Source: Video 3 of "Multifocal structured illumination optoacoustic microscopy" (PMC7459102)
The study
The authors build an optoacoustic microscope that scans a grid of focused laser spots over tissue and detects the resulting ultrasound with a spherical array, and test it on phantoms and on the ears of living, anaesthetised athymic nude mice.

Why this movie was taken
It tests real-time imaging in vivo. A 100 µl solution of 25 nm gold nanoparticles, a light-absorbing contrast agent, was injected through the tail vein while the ear was imaged. Excitation was at 532 nm, which blood itself absorbs strongly, so vessels give signal without the agent. Colour shows optoacoustic signal in arbitrary units, from red (MIN) through green and blue to purple/magenta (MAX). Single panel, probably a projection of the 3D volume along the depth axis (not stated for the movie). Each image combines 10 × 10 grid positions with 128 detector channels, at 15 Hz (67 ms per image). The printed clock runs from 0.07 to 52.33 s; the injection time is not stated. Scale bar 1 mm.

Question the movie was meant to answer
Does the optoacoustic signal in the ear vessels change over the recording, and if so where, when and by how much?

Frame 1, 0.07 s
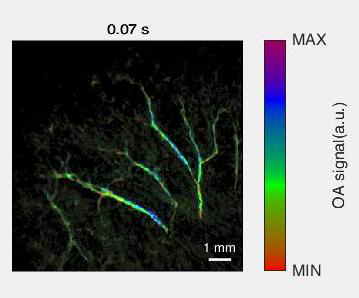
The mouse ear is a thin sheet of skin over cartilage, fed by branching arteries that usually run beside draining veins, with a capillary bed between them. Haemoglobin in the red cells absorbs the 532 nm pulses, warms and expands slightly, and so emits ultrasound; each vessel is drawn by its own blood. At this wavelength oxygenated and deoxygenated haemoglobin absorb fairly similarly, so signal alone does not separate artery from vein. Gold nanoparticles injected into the tail vein must pass through the right heart, lungs and left heart before reaching the ear arteries, then capillaries and veins, in mice typically within seconds. They absorb near 532 nm too, so they should add to the blood's signal, after dilution in roughly 2 ml of blood.

At 0.07 s several trees are already visible, their twigs merging into trunks that converge, probably toward the ear base. Signal is high in stretches of the thickest trunk and of one long branch, intermediate to low elsewhere, and faint in the terminal twigs; capillaries are not resolved. The unevenness probably reflects vessel calibre, depth and light delivery. Blood alone could explain this picture, so I treat it as the reference, although one frame cannot show that no gold has arrived or which way blood flows.

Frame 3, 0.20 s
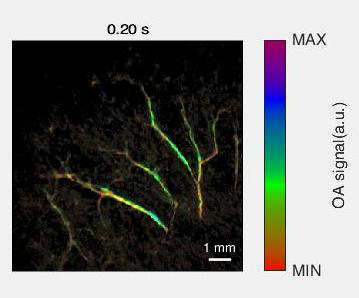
The ear's blood supply has probably not changed in this eighth of a second, although the signal falls in every visible vessel. The highest stretches of the thickest trunk and the long branch drop from about 0.5 to under 0.4 of the scale, the other trunks and twigs shift lower too, and even the faint signal between vessels declines. The trees look equally sharp and bright all the same, because the display seems to colour a fixed map of the vessels; their outlines therefore cannot report calibre or movement.

Blood in nude-mouse ear arterioles has been measured at systolic speeds of roughly 2 to 9 mm/s (PMC4059650), so it could travel only about a millimetre in 0.13 s, and smooth muscle takes longer than that to narrow an artery. Neither process should dim separate trees and the tissue between them together. An anaesthetised mouse's heart beats only about once in this time, and a pulse should affect arteries more than veins. A shared change in laser energy or display scaling is likelier. No gold arrival is visible, which would raise signal. The first frame is therefore a poor reference on its own; the baseline needs several frames.

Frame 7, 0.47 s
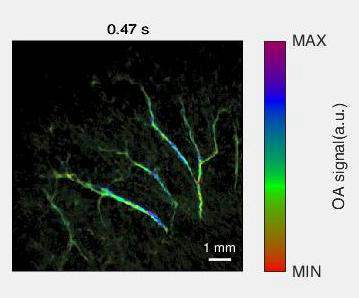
The blood in the ear is probably unchanged, although every visible vessel now gives more signal. The rise is slight by 0.33 s and larger by 0.47 s, when most vessels are back at or slightly above their 0.07 s level. The thickest trunk and the long branch regain high values, thin twigs and separate trees climb with them, and even the weak signal between vessels shifts upward. Stretches that were relatively strong or weak largely keep their rank.

A rise is what arriving gold should cause, but gold should enter arteries first and reach veins only after crossing the capillaries. Here no front travels along a vessel and no tree leads. About two heartbeats would fit into this interval, yet pulsing should favour arteries. Because this reverses the earlier fall, fluctuating laser energy or display scaling remains the likelier cause. Gold arrival would need a rise that outlasts these swings, preferably with an artery-to-vein order.

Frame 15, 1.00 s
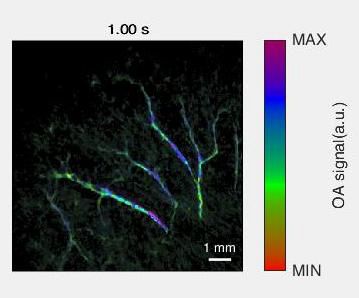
The ear's vessels all give more signal again, but still without the order that arriving gold should impose. Most of the rise comes by about 0.73 s, after which signal roughly levels off to 1.00 s. The thickest trunk climbs close to the top of the scale near its convergent end, the long branch reaches high values, and thin twigs, separate trees and the weak signal between vessels move up with them. The fixed vessel map used for display cannot show whether any vessel dilated.

The climb has now run in one direction since 0.20 s and holds briefly, which makes random pulse-to-pulse laser flicker a weaker explanation than before. A slower drift in laser output, perhaps at start-up, would lift everything together, including the tissue between vessels. Gold is not excluded, but it should probably need a second or more to cross from arteries to veins, and no tree leads here. A plateau lasting many seconds would help decide, although the thickest trunk has little display range left to show further increase.

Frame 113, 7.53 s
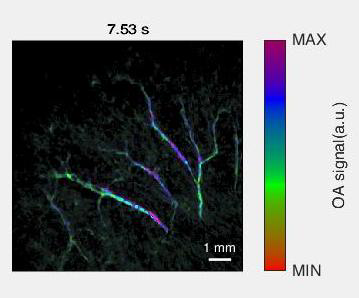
The ear's blood probably still carries little or no detectable gold through most of this interval, because signal falls below its 1.00 s level before recovering. By 2.07 to 3.27 s the thickest trunk loses its near-maximal stretch, and the long branch, thin twigs and other trees decline with it. They climb back unevenly from about 4.33 s, and by 7.53 s the long branch and the middle tree modestly exceed their 1.00 s values. Even the deepest dips stay well above the 0.20 s level, in vessels and tissue alike, so the opening climb looks like a lasting start-up step, probably in laser output, with recurring fluctuation on top of it.

The final rise could be the first gold, but it is smaller than the opening climb and again shared across trees and the tissue between them, with no visible artery-to-vein order. A mouse heart typically pumps a whole blood volume in under ten seconds, so mixing could blur that order in frames about a second apart. Persistence above this level would favour gold.

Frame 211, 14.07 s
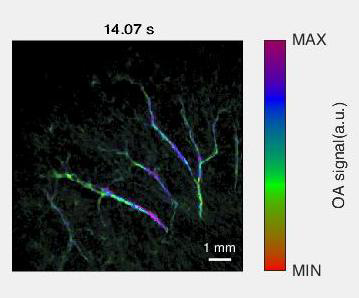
The ear's blood gains no abrupt load of gold here, because the modest rise at 7.53 s does not last. By 8.60 s the long branch, the middle tree and the thickest trunk have all lost signal. They rise near 9.93 s, dip together again near 11.80 s, and peak near 13.27 s, higher than at 7.53 s, before slipping by 14.07 s. At that point the long branch and the outer part of the middle tree end somewhat below their 7.53 s values, while the convergent end of the thickest trunk is again near the top of the scale.

Gold of this size usually circulates for minutes or longer. A first-pass peak can fall as the bolus mixes, but it should not leave arteries and veins together within about a second, so these peaks are better read as shared swings, probably in laser energy. Averaged over the whole interval, however, the middle tree and the convergent end of the trunk stand about 0.05 of the scale higher than in the previous one, while tissue between vessels gains only about 0.01 and the inner long branch nothing. That could be the first gold mixing in, but it is too small to assign.

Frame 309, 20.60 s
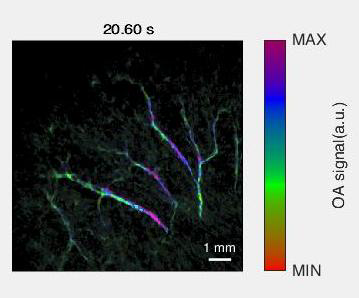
The ear's blood may be starting to absorb more during this interval, although the gain shows only when the swings are averaged. Signal peaks near 17.13 s, falls to its lowest near 18 s, clearest in the long branch, and steps up sharply by 18.33 s. It holds for about a second, dips again near 19.9 s, below the long branch's 14.07 s level, and recovers toward the top of the scale by 20.60 s. The thickest trunk's near-maximal stretch also lengthens at the end, while faint twigs show no consistent change.

These rises and falls are shared by all the trees and the tissue between them, so laser fluctuation still fits the fast part. The averages differ by vessel: compared with about 1 to 7.5 s, the middle tree and the convergent end of the thickest trunk are up by about 0.07 to 0.08 of the scale and the long branch by about 0.04, while the tissue between vessels is up by only about 0.02. A shared laser change moves tissue as much as most vessels, so this surplus looks local to the vessels, as slowly mixing gold would be. A shift in focus or local blood content could also do it.

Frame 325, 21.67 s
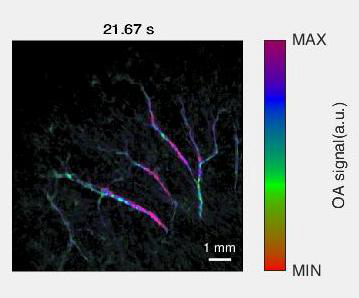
The ear's vessels jump together to their highest signal so far, which could mark gold-laden blood, although the step is too abrupt and too uniform to assign to it. The earlier gain first sags slightly through 21.40 s, so it was not a steady build-up. Then, within 0.27 s, the long branch and middle tree approach the top of the scale, the near-maximal stretch of the thickest trunk extends well toward the periphery, and the thin twigs and weak signal between vessels shift upward too.

Gold should probably need a second or more to pass from arteries through capillaries to veins. Here separate trees and the tissue between them rise at once by nearly equal steps, with no travelling front, so a jump in laser energy, perhaps on top of some gold, explains the timing better. The step exceeds the swings since 1 s, however, so whether it persists matters. The brightest trunk stretches have little display range left.

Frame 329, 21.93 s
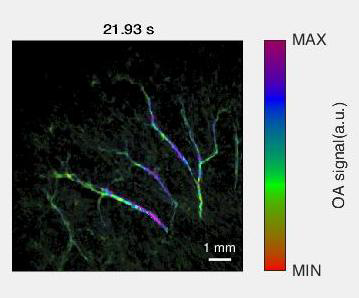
The ear's blood cannot have gained and lost a load of gold this quickly, so the jump at 21.67 s was most likely not its arrival. The signal slips slightly by 21.80 s and drops further by 21.93 s, in every tree together, back to about the level just before the jump. The long branch and middle tree fall from near the top of the scale to merely high values, the near-maximal stretch of the thickest trunk shrinks back toward its convergent end, and twigs and the tissue between vessels decline too.

Even at the several millimetres per second measured in mouse-ear arterioles (PMC4059650), blood would travel at most about two millimetres in 0.27 s, too little to clear a trunk nearly five millimetres long, and slower venules would clear later. No washout front moves along any vessel, and tissue between vessels falls by as much. Fluctuating laser energy again fits best. A smaller amount of gold beneath these swings remains possible, but only a raised level averaged over many frames would reveal it.

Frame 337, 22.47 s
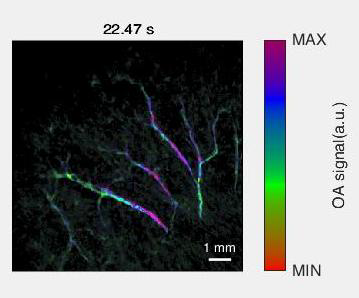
The ear's blood gives a second surge of signal, but the surge itself again looks like a shared swing rather than a bolus of gold passing through. Signal stays low with little change to 22.20 s, then jumps by 22.47 s. The long branch and middle tree return toward the top of the scale, and the thickest trunk's near-maximal stretch lengthens from its convergent end. Thin twigs, the separate peripheral vessels and the weak signal between vessels rise with them.

Gold travelling with blood could not fill separate trees and their twigs together in 0.27 s, and no front is visible. The two peaks lie about 0.8 s apart, an interval that breathing under anaesthesia could produce, though laser fluctuation remains likelier. One detail makes some gold more plausible than before: tissue between vessels only reaches the level of the strongest earlier swing, near 13.3 s, while the long branch and middle tree exceed theirs by about 0.04 of the scale. Extra absorption confined to blood would do that. Troughs that also stay raised would be stronger evidence.

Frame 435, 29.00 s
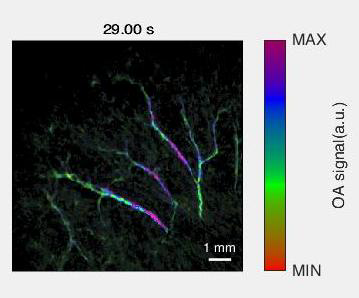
The ear's blood probably absorbs more in some vessels than it did in the first seconds, since the lows of the continuing swings have risen. From 22.47 s signal drops by 23.53 s, recovers by about 25.6 s to a peak, then eases down to 29.00 s with smaller swings. The long branch never falls below about 0.75 of the scale here, whereas its earlier lows reached about 0.6. Its average is near 0.80, against 0.66 in about the first 7 s; the middle tree rises from 0.63 to 0.77 and the convergent end of the thickest trunk from 0.72 to 0.84.

A raised floor is what circulating gold should leave, and tissue between vessels gains only about 0.04, so slow laser drift alone does not explain it. The gain develops over roughly 20 s, which a slow injection could produce, but mixed gold should reach every vessel, and the far tree's stem rises no more than the tissue around it. A change in focus, in local blood content, or in light delivery along these vessels therefore remains possible alongside gold.

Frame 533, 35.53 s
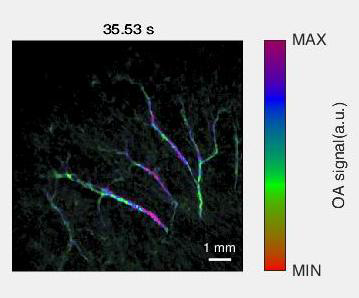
The ear's blood holds its raised absorption in some vessels but not in the long branch. That branch is high near 30.07 s, drops by 31.27 s and reaches about 0.62 of the scale by 32.2 s, as low as in the dip near 18 s. It rebounds by 33.40 s, slips again, and partly recovers by 35.53 s. The middle tree and the convergent end of the thickest trunk dip at the same moments, but only to about 0.71 and 0.77, well above their lows before 20 s.

Mixed, circulating gold should not leave and return within a second, so the fast swings remain shared, probably from laser energy. The slow part differs by vessel: averaged over the interval, the middle tree and the trunk's convergent end stay at about their 22.47 to 29.00 s level, tissue between vessels is unchanged, and the long branch slides. A single change in laser energy would not do that. Slow washout of gold from one vessel is possible, but so is a shift of focus or light delivery along the long branch, or a local fall in its blood content.

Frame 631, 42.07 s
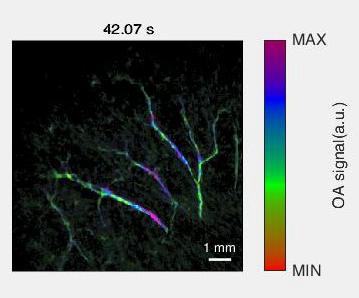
The ear's blood again gains and loses signal too quickly for mixed, circulating gold. Signal swings moderately to 38.3 s, then rises in two separate surges, peaking near 38.73 s and 39.80 s with a clear dip near 39.3 s between them. In both, the long branch and middle tree come close to the top of the scale, the thickest trunk's near-maximal stretch lengthens, and twigs and the weak signal between vessels climb to their highest of the movie so far. By 41.00 s every tree has fallen, with the long branch near 0.62 of the scale, and only a partial recovery follows by 42.07 s.

Two surges about 1.1 s apart, each lifting tissue between vessels as much as the blood, do not fit a first-pass bolus, which should rise once and fade later in veins. Shared laser fluctuation fits best; breathing could also set such an interval. At the trough the long branch is as low as before 20 s, but the middle tree stays near 0.73 and the convergent trunk near 0.82, well above their early lows. A lasting extra absorption in those vessels, from gold or another local cause, therefore remains plausible.

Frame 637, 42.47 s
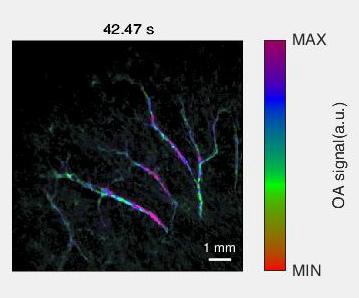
The ear's vessels gain signal together over this 0.4 s, more likely another shared swing than gold entering the blood. The rise is slight by 42.20 s, clearer by 42.33 s, and continues to 42.47 s. The inner half of the long branch and the middle tree move toward the top of the scale, while the side trees, thin peripheral vessels and weak signal between vessels climb with them.

In the thickest trunk, the near-maximal stretch lengthens by roughly a third to half a millimetre from its convergent end, a pace that blood could match, so it might pass for an advancing bolus front. But that end was already the strongest, so a uniform gain would push the same boundary outward, and distant twigs rise without delay. Fluctuating laser energy therefore still fits best. Gold would need this level to persist.

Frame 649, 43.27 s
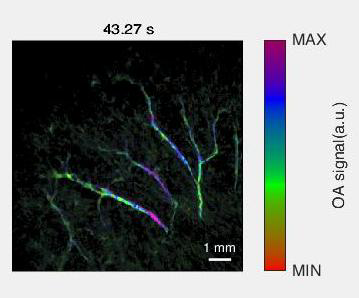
The ear's blood has not kept the gain seen at 42.47 s, so that rise fails the persistence test for gold. Signal holds near its peak to about 42.73 s, falls most clearly by 42.87 s, changes little to 43.13 s and slips again by 43.27 s. The long branch loses its near-maximal stretches along most of its inner half, the middle tree drops a step, and side trees, peripheral vessels and the weak signal between vessels decline too.

The thickest trunk adds a useful test. Its near-maximal stretch, which had lengthened outward, now shrinks back to the convergent end. In an artery, gold would fill that end first and clear from it first; in a vein, gold would arrive from the periphery and clear there first. Extending outward and then retreating inward fits neither, but fits a shared gain rising and falling, probably in laser energy. A small, steady gold contribution beneath the swings remains unresolved, and the middle tree's trough here is still well above its lows in the first seconds.

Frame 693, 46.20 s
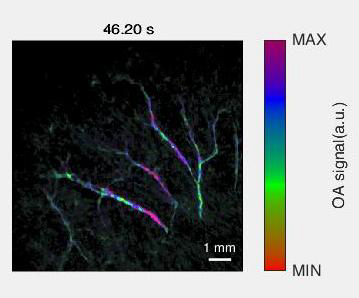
The ear's blood may carry slightly more absorber by 46.20 s, but rapid shared swings still dominate. Signal rises by 43.80 s, eases to 44.33 s, peaks again at 45.13 s, dips by 45.67 s and climbs once more. At the end the middle tree nears the top of the scale, the thickest trunk's near-maximal stretch is longer, and its peripheral part, the side trees and the thin twigs all sit above their 43.27 s levels.

The dips stay shallower than at 43.27 s in the long branch, as mixed gold would require, though tissue between vessels ends about 0.10 of the scale higher too, which points to a shared gain for much of the final climb. The long branch is slightly lower than at 45.13 s while the twigs are higher, so a single laser gain is not the whole story; uneven light delivery or small breathing-related shifts in focus could add to it. No artery-to-vein order is visible, so first-pass gold is not evident.

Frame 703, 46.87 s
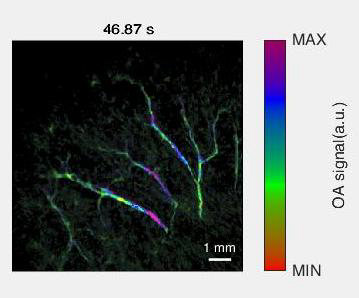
The ear's blood has not kept the jump in signal seen at 46.20 s: it is lost within 0.67 s, so that step no longer supports gold. Signal holds to 46.33 s, slips by 46.47 s and keeps easing to 46.87 s. The inner half of the long branch falls from near the top of the scale to merely high values, the middle tree drops a step, and the side trees, thin twigs and weak signal between vessels decline with them. The thickest trunk stays near-maximal only at its convergent end.

Intravenous gold is taken up mainly by phagocytes of the liver and spleen (PMC5468332), typically over minutes or longer, so the blood could not clear it this fast. A trailing bolus should leave a travelling edge, and none is visible. Fluctuating laser energy still fits best. A breath could also take about this long, but the display's fixed vessel map would hide both the small movement and any constriction.

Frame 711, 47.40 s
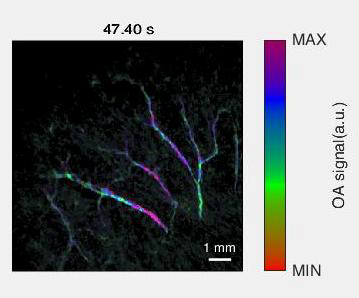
The ear's vessels regain signal together, which again looks more like a shared swing than gold entering the blood. Little changes to 47.13 s; the climb then shows by 47.27 s and is largest by 47.40 s. The inner half of the long branch moves to near the top of the scale, the middle tree follows, and side twigs, the separate peripheral vessels and the weak signal between vessels rise too. The thickest trunk's near-maximal stretch lengthens outward, as a shared gain would make it do.

Since about 42.5 s, the peaks I have noted fall roughly 1.1 to 1.3 s apart. Breathing under deep anaesthesia could keep that pace, about 50 breaths a minute, so I give it more weight than before, though a periodic laser fluctuation would look the same. The display's fixed vessel map cannot show whether the ear shifts or the vessels widen, so neither is supported or excluded. Gold would still need the troughs to stay raised.

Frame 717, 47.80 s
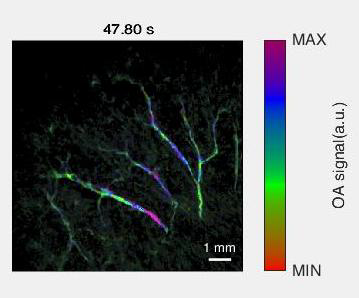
The ear's blood has again failed to hold its extra signal, so the 47.40 s peak does not count as lasting gold either. Signal stays near that peak to 47.53 s, drops clearly by 47.67 s and slips further by 47.80 s. The long branch and middle tree fall from near the top of the scale to merely high values, with intermediate stretches farther out. The thickest trunk keeps its near-maximal signal only toward its convergent end, and thin twigs and the tissue between vessels decline too.

The peak and fall fit the roughly one-second rhythm I noted, but not one specific cause. If breathing acted by changing venous return, veins should swing more than arteries, yet all the trees fall together and tissue between vessels falls almost as much. Breath-driven changes in focus could affect everything at once, and the fixed vessel map would hide them. A shared fluctuation in laser energy remains simplest.

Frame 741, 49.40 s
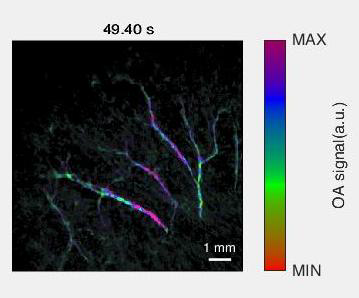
The ear's vessels gain signal together again, more likely from another shared swing than from gold entering the blood. Signal changes little to 48.33 s, rises only slightly to a low plateau near 48.7 s, eases through 49.13 s, then steps up to its highest level of this interval at 49.40 s. By then the inner half of the long branch and much of the middle tree are near the top of the scale, the thickest trunk's near-maximal stretch has lengthened outward by about half a millimetre since 48.33 s, and the thin twigs and peripheral vessels have climbed too.

The dip at 49.13 s is no shallower than at 47.80 s in the long branch or the convergent trunk and only slightly shallower in the middle tree, so it adds no evidence of a rising floor. The weak rise near 48.7 s roughly fits the 1.2 s rhythm, whereas the larger one to 49.40 s comes only about 0.7 s later, so a regular breathing cycle gains no further support. Fluctuating laser energy remains simplest.

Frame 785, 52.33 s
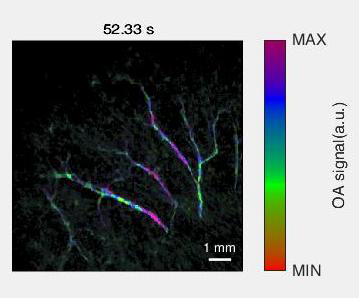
The ear's blood ends the recording with no new arrival of gold, but with a lasting, averaged gain in some vessels. The 49.40 s peak fades to a dip near 50.73 s, when the long branch has lost most of its near-maximal signal. All trees, their twigs and the tissue between them then surge to a stronger peak near 51.4 s, dip near 52.20 s and recover by 52.33 s. These swings remain shared, probably from laser energy, and no regular 1.2 s rhythm continues, so breathing gains no support.

Beneath them, signal averaged from 42.5 s stands at about 0.80 of the scale in the middle tree, against 0.63 in the first 8 s, and at about 0.85 against 0.72 in the convergent trunk; tissue beside them gains less than half as much. The inner long branch, which gained most near 25 to 30 s, now exceeds its early level by about as much as its surrounding tissue does, and the far tree's stem gains less than its surroundings. Gold could explain the vessel-confined rise, but mixed gold should reach every vessel, so local changes in focus, light delivery or blood content are not excluded. Saline and pulse-energy records would be needed.

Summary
The mouse ear's vessels are mapped by their own blood: haemoglobin absorbs the 532 nm pulses and emits ultrasound. Gold injected into the tail vein should pass the heart and lungs, enter the ear's arteries, then reach its veins. Signal dips at 0.20 s and steps up by 1.00 s in vessels and tissue alike, probably as the laser starts, then keeps swinging. The swings affect separate trees and the tissue between them together, often within 0.3 s, with dips near 18, 32.2 and 41.0 s and peaks at 13.3, 21.67, 38.73, 39.80 and 51.4 s. Blood flow could not exchange a load of gold that fast, so fluctuating laser energy probably dominates. Beneath the swings a slower rise builds from about 5 to 25 s in the long branch, the middle tree and the convergent end of the thickest trunk. It exceeds that of the tissue beside them, as gold mixing into blood could produce. It persists in the middle tree and the trunk; the inner long branch loses most of it after about 31 s. The display seems to colour a fixed map of the vessels, so it cannot show dilation, constriction or movement.

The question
The movie answers this partly. Signal does change, and averaging shows where. From the first 8 s to 42.5 to 52 s, on a scale from 0 (MIN) to 1 (MAX), the middle tree rises from about 0.63 to 0.80 and the convergent trunk from about 0.72 to 0.85, while nearby tissue gains about 0.05 to 0.07. The inner long branch reaches about 0.80 near 22 to 30 s and falls back to about 0.73. The far tree's stem and the vessel at the edge of the field gain no more than about 0.03 by the end. A shared laser drift should lift tissue and vessels alike, so it does not explain the surplus. The arbitrary scale, partly exhausted in the trunk, gives no reliable fold change. Without an injection time, a saline control or an artery-to-vein front, I cannot assign the surplus to gold, although it is the best candidate signal in the movie.

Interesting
First, the slow rise is unequal. Fully mixed gold should raise every vessel, yet the far tree's stem does not follow, and the inner long branch gains and then loses signal. Unequal perfusion or blood content could do this, but so could a drift of focus or illumination. Confidence in the contrast is good, in any one cause low. A saline injection and per-vessel traces corrected for pulse energy would test it.

Second, from about 42.5 to 47.4 s, the main peaks lie roughly 1.1 to 1.3 s apart. Slow breathing under anaesthesia could modulate blood content or focus, but the rhythm was not sustained and a periodic laser fluctuation would look the same. Confidence is low; recording respiration, ECG and the energy of every laser pulse would separate these causes.

Third, the thickest trunk seems to contain two strands of different signal near its side branch at 14.07, 29.00 and 52.33 s. They could be an artery running beside its vein, or overlapping branches. Confidence is low; multi-wavelength oximetry and Doppler flow could identify them.

